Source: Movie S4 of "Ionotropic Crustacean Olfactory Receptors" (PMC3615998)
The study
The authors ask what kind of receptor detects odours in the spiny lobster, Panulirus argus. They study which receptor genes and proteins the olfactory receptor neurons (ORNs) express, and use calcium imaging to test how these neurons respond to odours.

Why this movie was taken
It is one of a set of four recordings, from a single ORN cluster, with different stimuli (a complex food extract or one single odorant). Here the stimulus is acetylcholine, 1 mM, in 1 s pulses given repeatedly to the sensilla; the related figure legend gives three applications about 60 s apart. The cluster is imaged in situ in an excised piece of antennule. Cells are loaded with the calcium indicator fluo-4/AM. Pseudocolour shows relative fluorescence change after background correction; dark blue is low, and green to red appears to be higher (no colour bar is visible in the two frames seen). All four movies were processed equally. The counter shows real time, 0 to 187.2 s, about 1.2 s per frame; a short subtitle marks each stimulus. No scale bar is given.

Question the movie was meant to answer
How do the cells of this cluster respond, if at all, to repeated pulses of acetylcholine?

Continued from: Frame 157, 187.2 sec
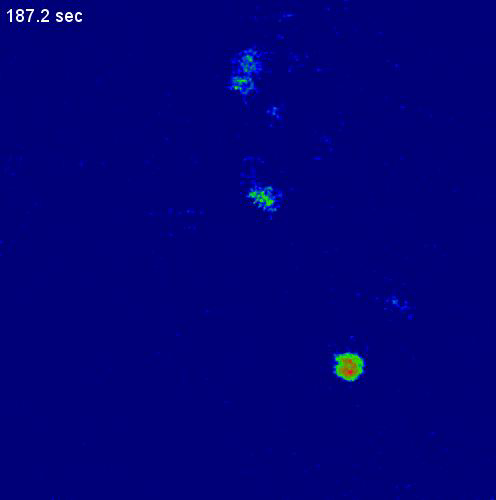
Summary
Each aesthetasc hair is served by a cluster of ORNs. An excitatory odorant depolarises the dendrite in the hair, calcium enters, and fluo-4 reports the rise in the soma. Here most of the cluster stayed silent, and three behaviours stood out. The second ORN was quiet at rest and jumped at 12.0, 72.0 and 132.0 s, exactly 60 s apart. Each time it stayed high for about 10 s, fell to half its peak some 18 to 20 s after onset, and returned to baseline (by 55.2, 114.0 and 165.6 s). The third ORN became active from 48.0 s with no new pulse and cycled every 11 to 12 s, with main lows at 68.4, 79.2, 90.0, 102.0, 112.8, 124.8, 136.8, 148.8 and 160.8 s. From 112.8 s on the troughs grew shallower as its average calcium rose, and it ended with the strongest signal. Two central neurons were active separately: the upper one flickered and then waned, while the lower one climbed slowly in the last minute, as did weak bodies farther above. Firing and calcium clearance are inferred throughout, because only somatic calcium was imaged.

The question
The movie answers this fairly well. One cell, the second ORN, responds to all three acetylcholine pulses, and two very weak patches rise with it each time, close to the noise. The markers come on at 4.8, 70.8 and 124.8 s in all three single-odorant recordings, yet arginine-excited cells also rise at about 12, 72 and 132 s. The markers are therefore only approximate, and the cell's delay to the odorant looks constant. At least ten cells rose with all three arginine pulses, so the silence of most cells here is not failed loading or viability. Aspartate excited other cells but none at the second ORN's approximate place, which argues against a simple flow effect. The third ORN and the upper central neuron did not follow the pulses. No blank pulse is shown, the map may miss weak or inhibitory responses, and the movie cannot identify the receptor.

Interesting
1. The second ORN's calcium outlasts a 1 s pulse by tens of seconds, and each response is slightly weaker and shorter than the last. Long responses also follow the food extract and arginine, so prolonged firing or slow clearance is a general property here rather than special to acetylcholine. The duration is clear; the weakening is small, rests on three trials and could include dye bleaching. Spike recording with calcium imaging and varied pulse intervals would test it.

2. The third ORN looks like a rhythmic burster: an 11 to 12 s period stands above chance in both the earlier and later parts of its activity, and lies within the range known for lobster ORNs (0.015 to 0.9 Hz, PMC3325939). The pulses did not obviously reset it. Its rising floor could mean longer bursts, steadier firing or failing calcium control in excised tissue. I am fairly sure of the rhythm and unsure of the cause. Long unstimulated recordings, spike recording and a viability dye would help.

3. Two very weak patches, one far above the central pair and one on its opposite side, rose after all three onsets of the second ORN, at a fifth of its strength or less. They may be out-of-focus or weakly acetylcholine-sensitive cells. My confidence is moderate for the timing and low for the cause; imaging at other depths, more trials and higher acetylcholine doses would test it.

